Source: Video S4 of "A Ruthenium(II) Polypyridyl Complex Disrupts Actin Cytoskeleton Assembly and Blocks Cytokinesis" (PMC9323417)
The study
The authors add RuRuPhen, a compound with two ruthenium centres that is taken up by living cells, to cultured human cancer cells and to purified actin, and test what it does to the cell skeleton, cell behaviour and cell division.

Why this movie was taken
It is one of two time-lapse movies of living CP70 cells (A2780-CP70, a human cancer line) treated with 100 µM RuRuPhen, to be compared with two movies of untreated cells. There is a single panel, in grey, apparently transmitted light. No fluorescent marker is described for it; the faint red speckle is not explained. The movie covers 0 to 20 h in 121 frames, so about 10 min apart if evenly spaced. No clock or scale bar is visible. The dark band across the first frame contains no cell image and is not explained.

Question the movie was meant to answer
How do cells look, behave and divide over 20 h with the compound, compared with untreated cells?

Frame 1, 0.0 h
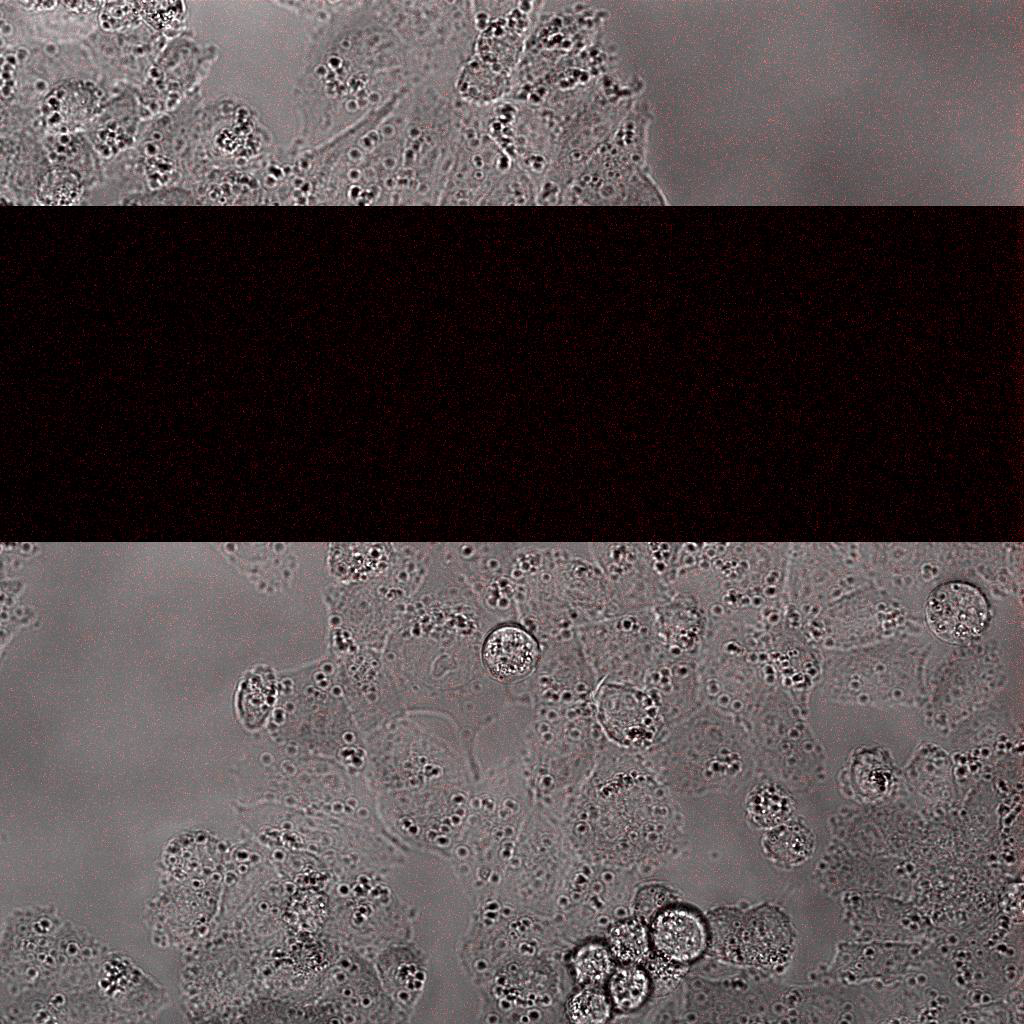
These are CP70 cells, a cisplatin-resistant human ovarian carcinoma line, growing as adherent islands with cell-free substrate between them. In cells like these, actin polymerisation pushes out thin lamellae, actomyosin tension and adhesions hold the cell flat, and the cortex stiffens to round the cell up for mitosis. An actin-myosin ring then pinches the daughters apart, and they respread. The experiment asks whether RuRuPhen disturbs these steps, so spreading, edge movement and completion of division are the behaviours to follow. That this dish received the compound is only inferred from file order. RuRuPhen-type complexes luminesce inside cells (PMC4298790), but the speckle here is almost equal over cells, bare substrate and the blank band, so it is probably detector noise and not evidence of uptake.

At the start most cells are still attached and well spread, with broad, thin margins bordering the gaps and close contacts within the islands, so adhesion and the actin supporting it are largely in place. Many carry clusters of refractile droplets or vesicles, often beside the nucleus, probably lipid droplets or endolysosomes; without a marker they cannot be identified. A minority are round: some single, one touching pair, and a tight clump lying on or beside the sheet. These may be mitotic, newly divided, loosely attached or dying, and no chromosomes are clear enough to decide. One frame shows no motion, and the blank band hides about a third of the field.

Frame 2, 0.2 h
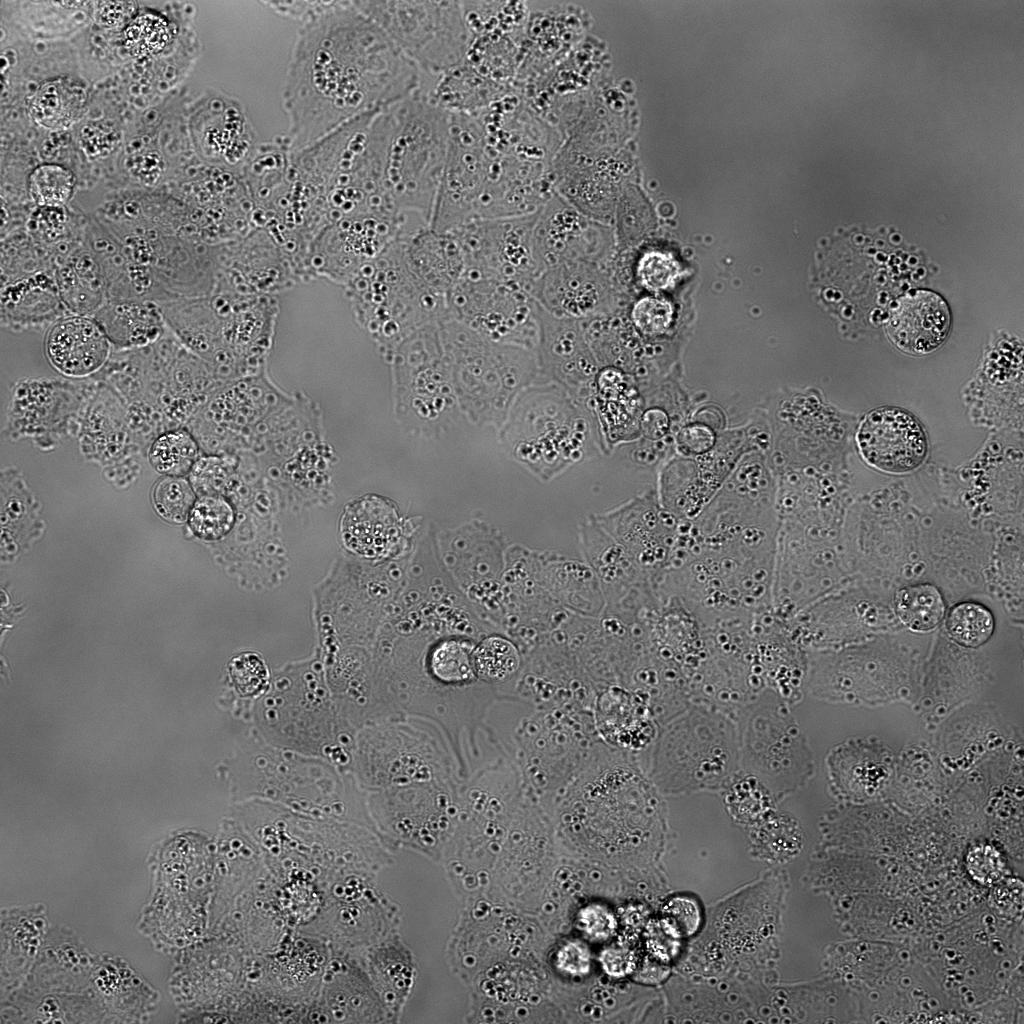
At least one rounded cell appears to have completed cytokinesis, so the actin-myosin ring can probably constrict in this culture. Near the right side of the sheet, a single large sphere has been replaced in the same place by two smaller, similar-sized touching cells, together roughly matching its volume. A second sphere, in the middle of the sheet, has also become a pair, but there a loose cell could have settled alongside. No furrow was caught in either case.

Actin-driven spreading also seems to be running. The cell beside the tight clump now has a broad, straight-edged lamella, and the touching pair noted earlier has lost its crisp round outlines. The clump's cells have shifted against one another, suggesting loose attachment.

The formerly hidden area holds mostly spread cells, with scattered large spheres and small rounded clusters. Two frames cannot show whether any of this is slower than usual.

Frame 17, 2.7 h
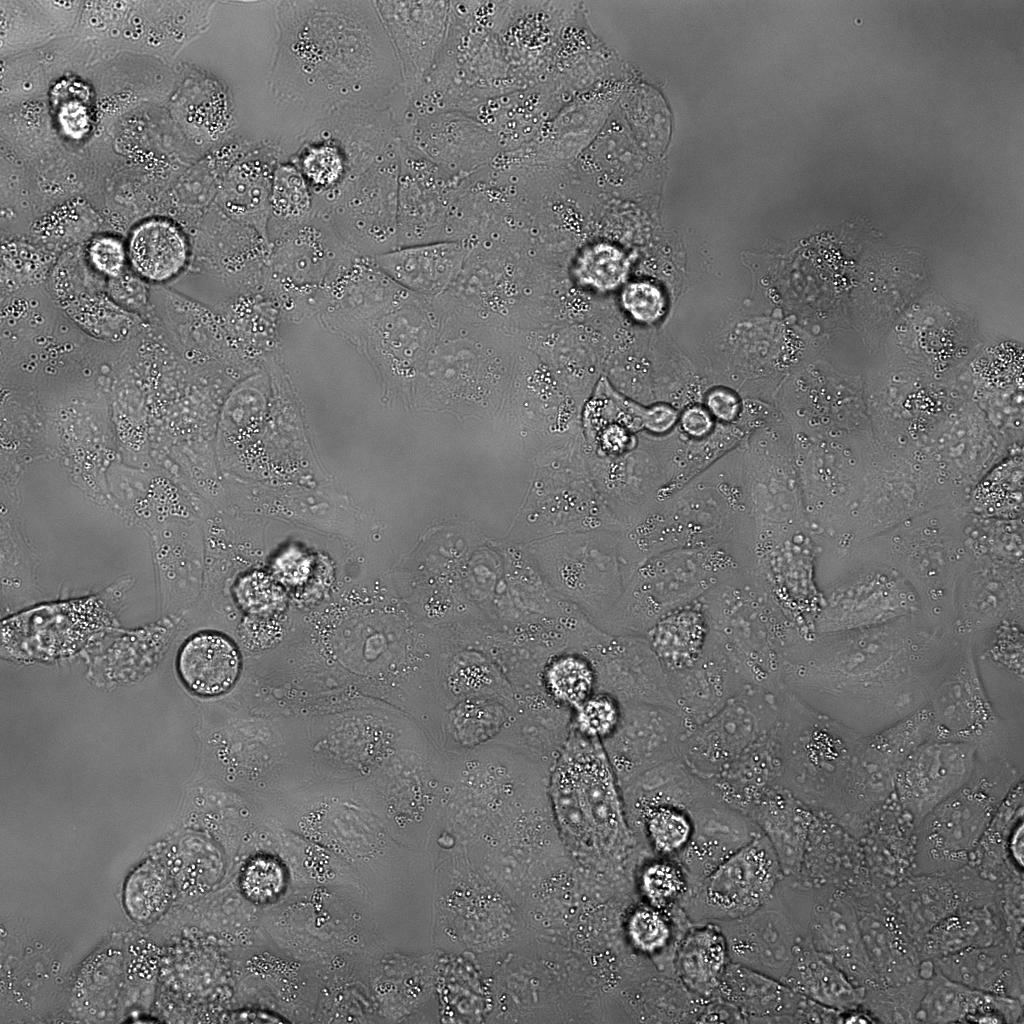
Mitotic rounding, cytokinesis and respreading all run during the first hours. In the middle of the sheet one granular cell pulls in its margins, leaving retraction fibres at about 1.3 h, is a smooth sphere by 1.8 h, shows a bar, probably its metaphase plate, at 2.2 h and is two touching cells by 2.3 h. Cortical actomyosin has probably rounded it and a contractile ring divided it, although the furrow falls between frames. At upper left, two large spheres present by 1.5 h are both pairs by 1.8 h, so this is not a single event.

Daughters can also re-adhere. The central pair from the last note flattens side by side, one by about 1 h and the other by 2.3 h, which favours division over a loose neighbour. A large sphere on the right splits by 0.7 h, and its products soon flatten.

Other cells stay detached. The clump unravels into a chain of spheres, and the rough, bright pair by the upper gap neither spreads nor visibly divides, so arrest or dying is possible. The droplets look finer, but nuclei and nucleoli have sharpened too, so focus may explain it.

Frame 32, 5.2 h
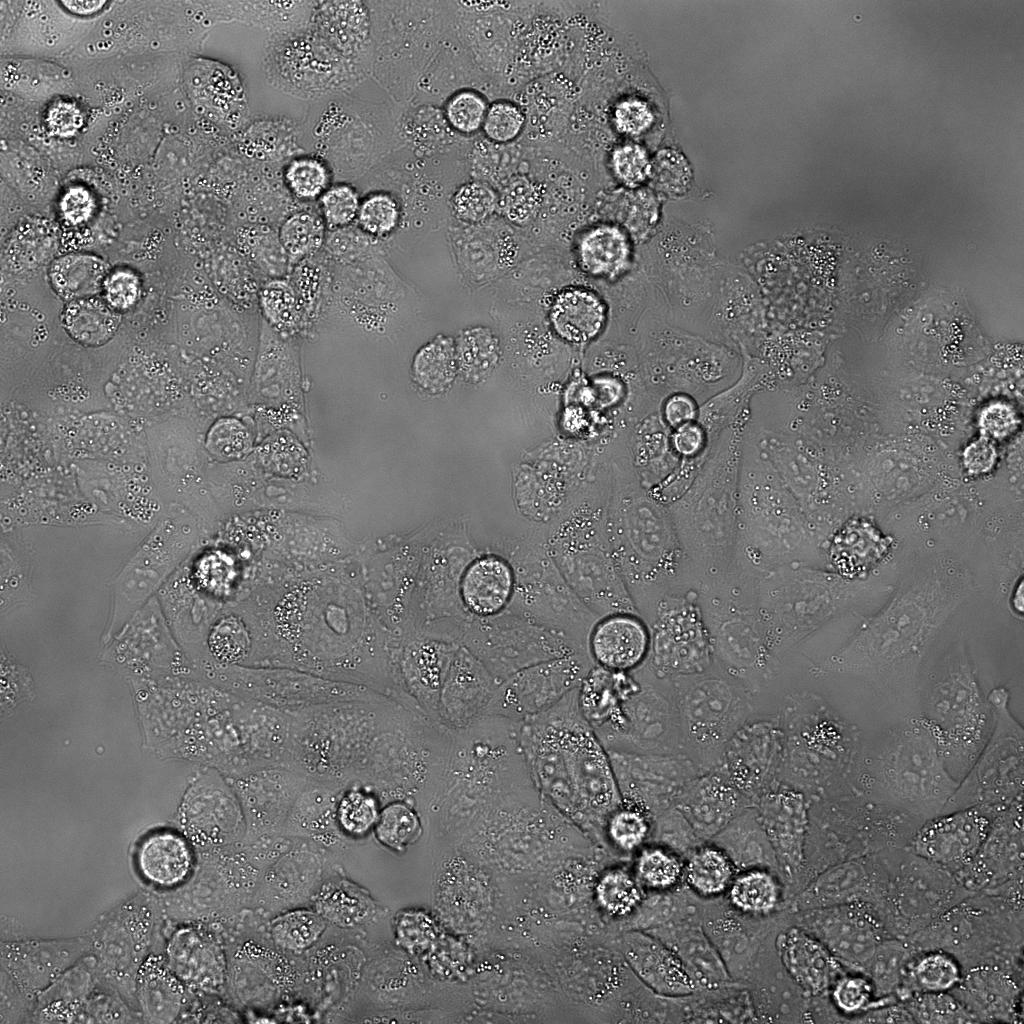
Many cells enter and finish mitosis in this interval, so spindle and contractile ring work in most that try. Beside the central gap, one cell draws in its margins by 4.0 h, is a smooth sphere at 4.3 h and two cells at 4.7 h, and its granular daughters are already flattening at 5.2 h. Several neighbours follow the same course, and a few spheres, including one at the top edge, show a faint bar, probably the metaphase plate. Rounding to separation takes about half an hour to an hour, which argues against a general mitotic block so far. Two new spheres in the mid-sheet are probably the next to divide.

Re-adhesion is less uniform. Some daughters, in the chain at upper left, still sit round almost an hour after splitting, perhaps because their adhesions reform slowly. Single round cells and short chains also stay unspread for over an hour in a companion movie of untreated cells, so this alone is not abnormal. The triangular cell near the centre collapses into a lumpy, refractile cluster that does not respread here, so it is probably dying.

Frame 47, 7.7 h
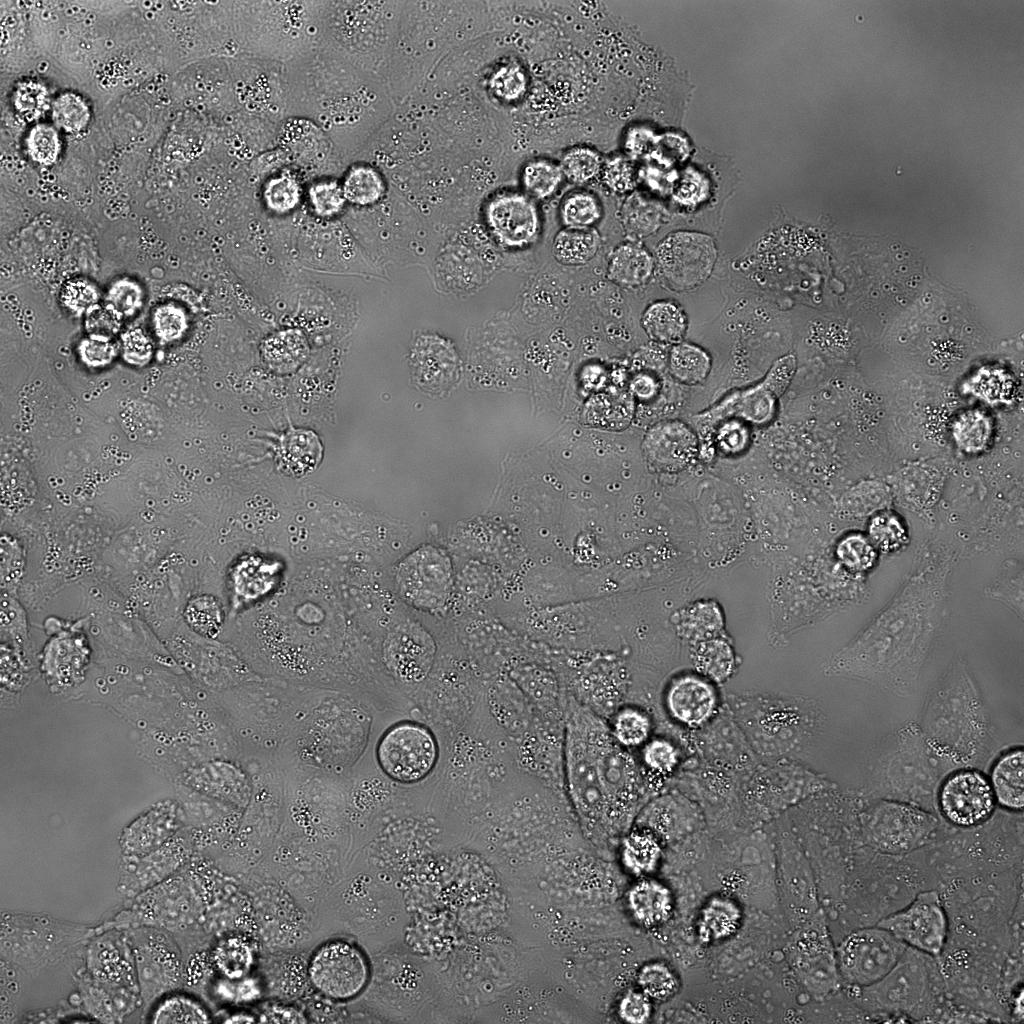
Cytokinesis still succeeds often, but the daughters now follow two courses. The two mid-sheet spheres have each split by 5.7 h, as expected. At the central gap, a spread cell is a sphere at 5.7 h, two cells at 6.0 h and largely flat by 6.8 h. A cell on the gap's left side divides by 6.8 h, and one probable daughter now extends thin processes, filopodia or retraction fibres. Rounding, constriction and respreading therefore still work where cells reach free substrate.

Daughters in the clusters stay round. At upper left, two large spheres divide by 6.8 h into a rosette that is still unspread at 7.7 h. The trio noted earlier remains round after at least 2.5 h, so "slow" re-adhesion now understates it. Weak adhesion, or simply lying on other cells, could explain this. One large, rough sphere in the upper-right clump apparently stays undivided throughout, perhaps arrested or dying. The collapsed central cell breaks into small refractile bodies, supporting death. New spheres show that mitotic entry probably continues.

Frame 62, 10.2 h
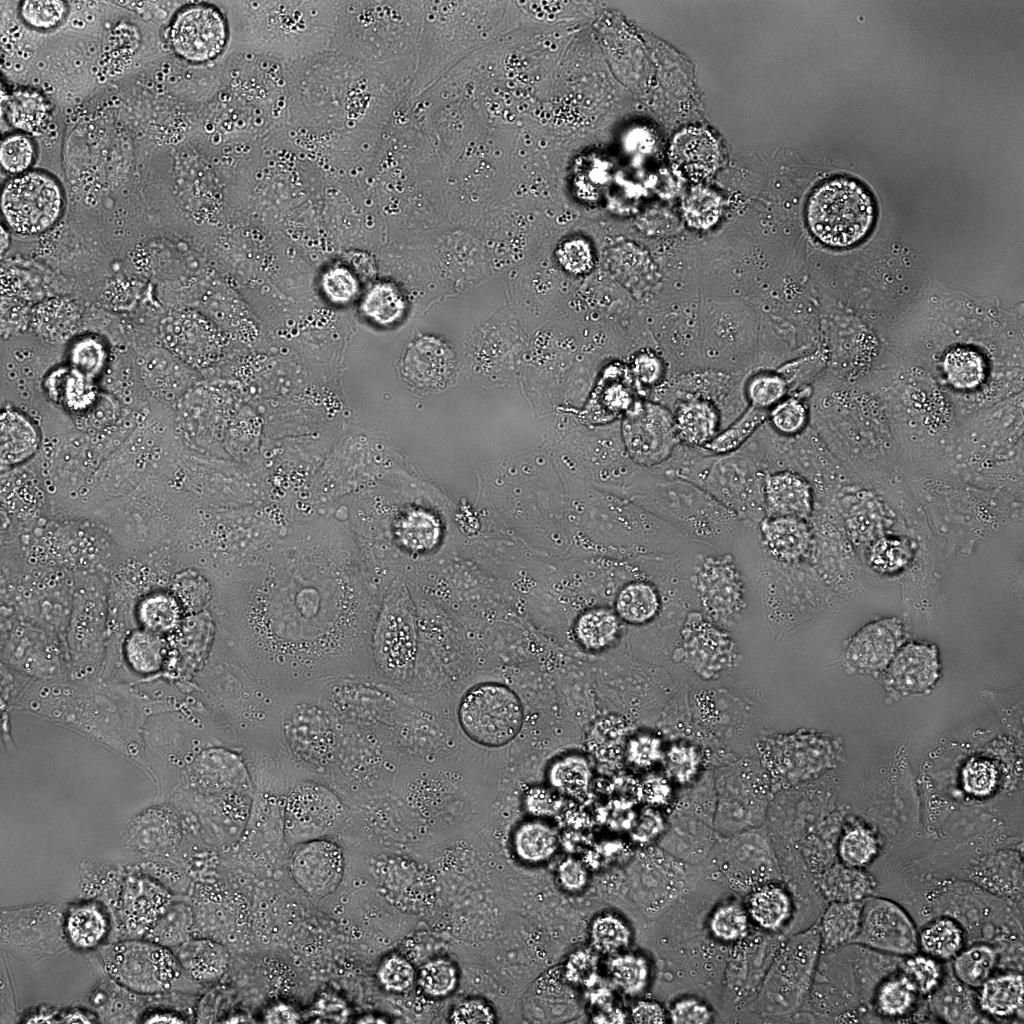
Cells still divide quickly at 10 h, and one abnormal division probably occurs. In the lower middle, an elongated cell with apparently two nuclei, perhaps left by an earlier failed cytokinesis, rounds into a giant sphere by 8.5 h. It holds that shape through 9.0 h, is lumpy at 9.3 h and seems to become at least three cells by 9.7 h, probably a multipolar division. Crowding neighbours make the count uncertain. Cancer lines can do this without any drug, so it is not evidence of one. A second giant follows: the very broad, flat cell at the edge of the upper-right gap has drawn up into a sphere about a third wider than ordinary mitotic cells by 10.0 h and is still whole at 10.2 h, so polyploid cells also enter rounding.

Elsewhere, spindle and ring work in pairs. A sphere at the right becomes two cells between 9.3 and 9.7 h, and both are flattening at 10.2 h.

Persistent rounding is not a general failure to adhere: beside the round trio, a sphere splits by 8.5 h and its daughters flatten by 9.0 h. The trio's cells remain round, while more round cells gather into the large central aggregate. The rough sphere I suspected of arrest is gone by 8.5 h, possibly divided as its chain swung, so arrest is less likely.

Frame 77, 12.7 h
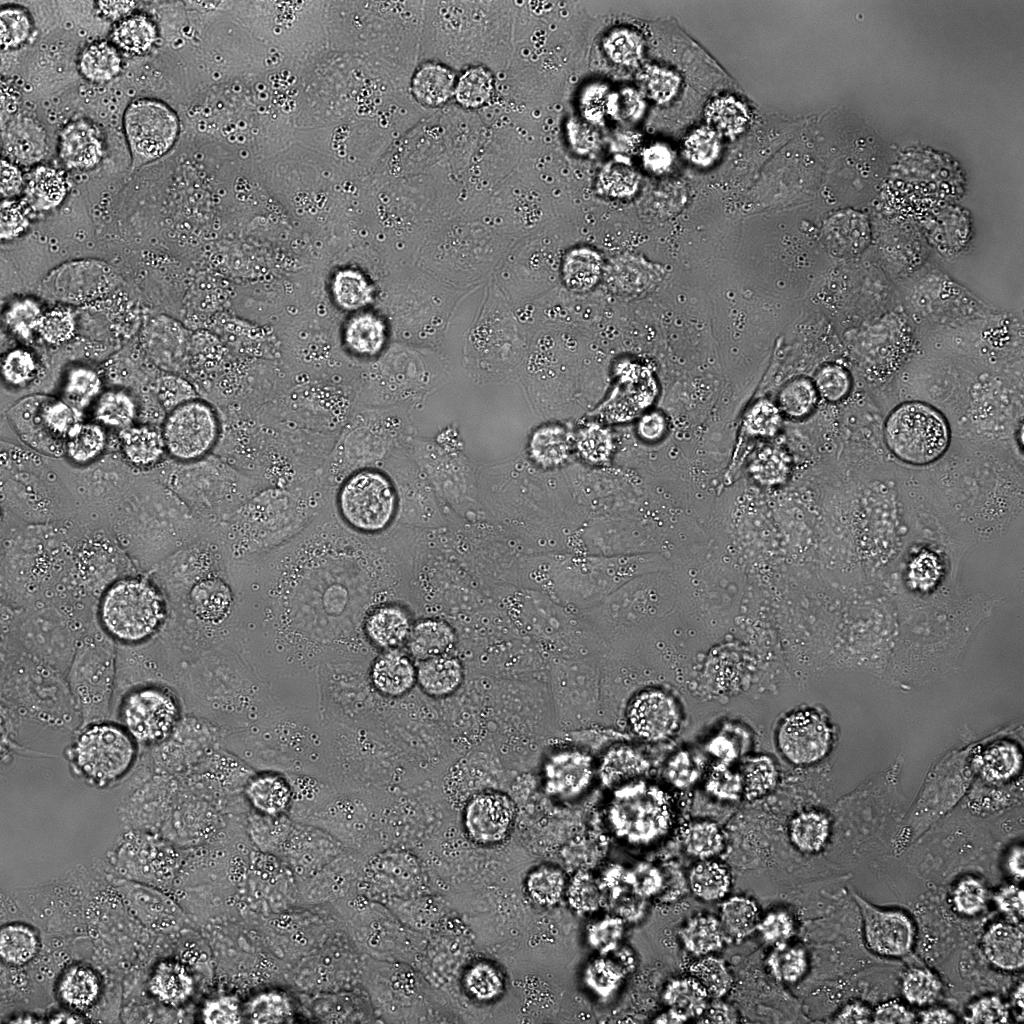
Cells still enter and finish mitosis at 12.7 h, but more daughters and loose cells remain round. Below the centre, one of two neighbouring rounded cells has split by 12.3 h and the other by 12.5 h, leaving four touching cells. At the top, a sphere becomes a pair over the same interval. Just left of the central gap, a spread spindle-shaped cell rounds up in under half an hour, so cortical contraction remains brisk. On the left another cell has drawn up into a large smooth sphere by 12.3 h and is still whole at 12.7 h.

Not every rounding ends in a clear pair. The giant cell beside the upper-right gap loses its smooth outline and is lumpy and elongated by 10.7 h, rough at 11.0 h and flattening again by 11.3 h. Slippage out of mitosis is possible, but an uneven division among its neighbours cannot be excluded. A different giant sphere emerges within the central aggregate by 11.0 h, stays round through 12.3 h and is rough by 12.7 h, suggesting delayed mitosis, perhaps in a polyploid cell, or early death; overlying cells prevent a decision.

Adhesion varies. The pair bordering the right-hand gap flattens over about an hour or more, whereas two cells above the central gap stay round throughout. Round cells accumulate in clusters, especially at lower right, probably through both division and poor re-adhesion.

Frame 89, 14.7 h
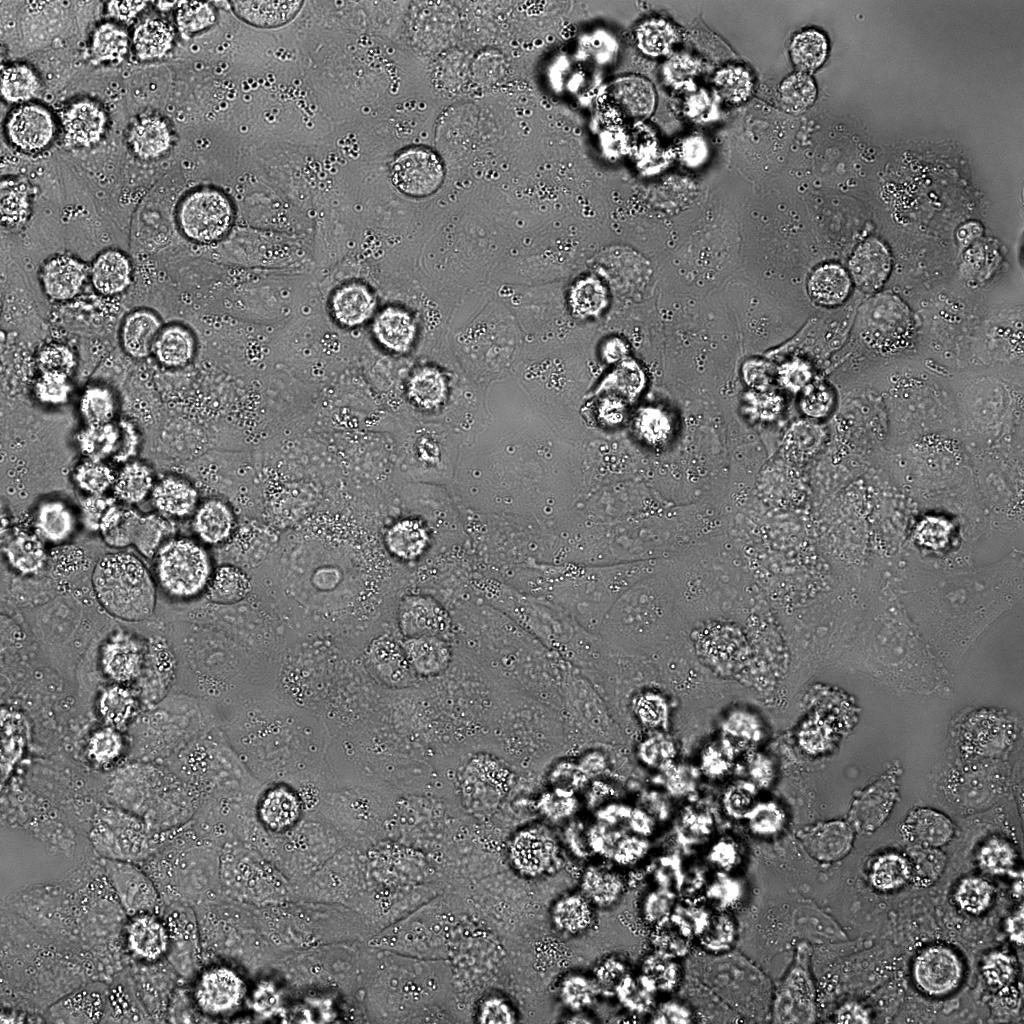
Division continues at 14.7 h, but mitotic timing and re-adhesion now vary more between cells. At the right, the large sphere seen at 12.7 h is two cells by 13.0 h and its daughters soon flatten; beside the large aggregate, another sphere divides by 14.0 h, and cells there are respreading by 14.7 h. At least three of the four cells below the centre also flatten, so prolonged rounding after division can still end in actin-driven spreading.

By contrast, the large sphere on the left, round since 12.3 h, is apparently undivided at 14.7 h while neighbours finish in under an hour. This is a clearer candidate for mitotic delay, though a loose polyploid or dying cell could look similar. The aggregate's giant sphere becomes lobed without clear daughters, making orderly division less likely; blebbing, death or overlying cells remain possible.

The pair above the central gap has stayed round since at least 9.7 h, about five hours, and is probably what is left of the earlier round trio. The left-hand round cells gather into a branching chain. Cell-cell attachment probably holds them together despite poor substrate adhesion.

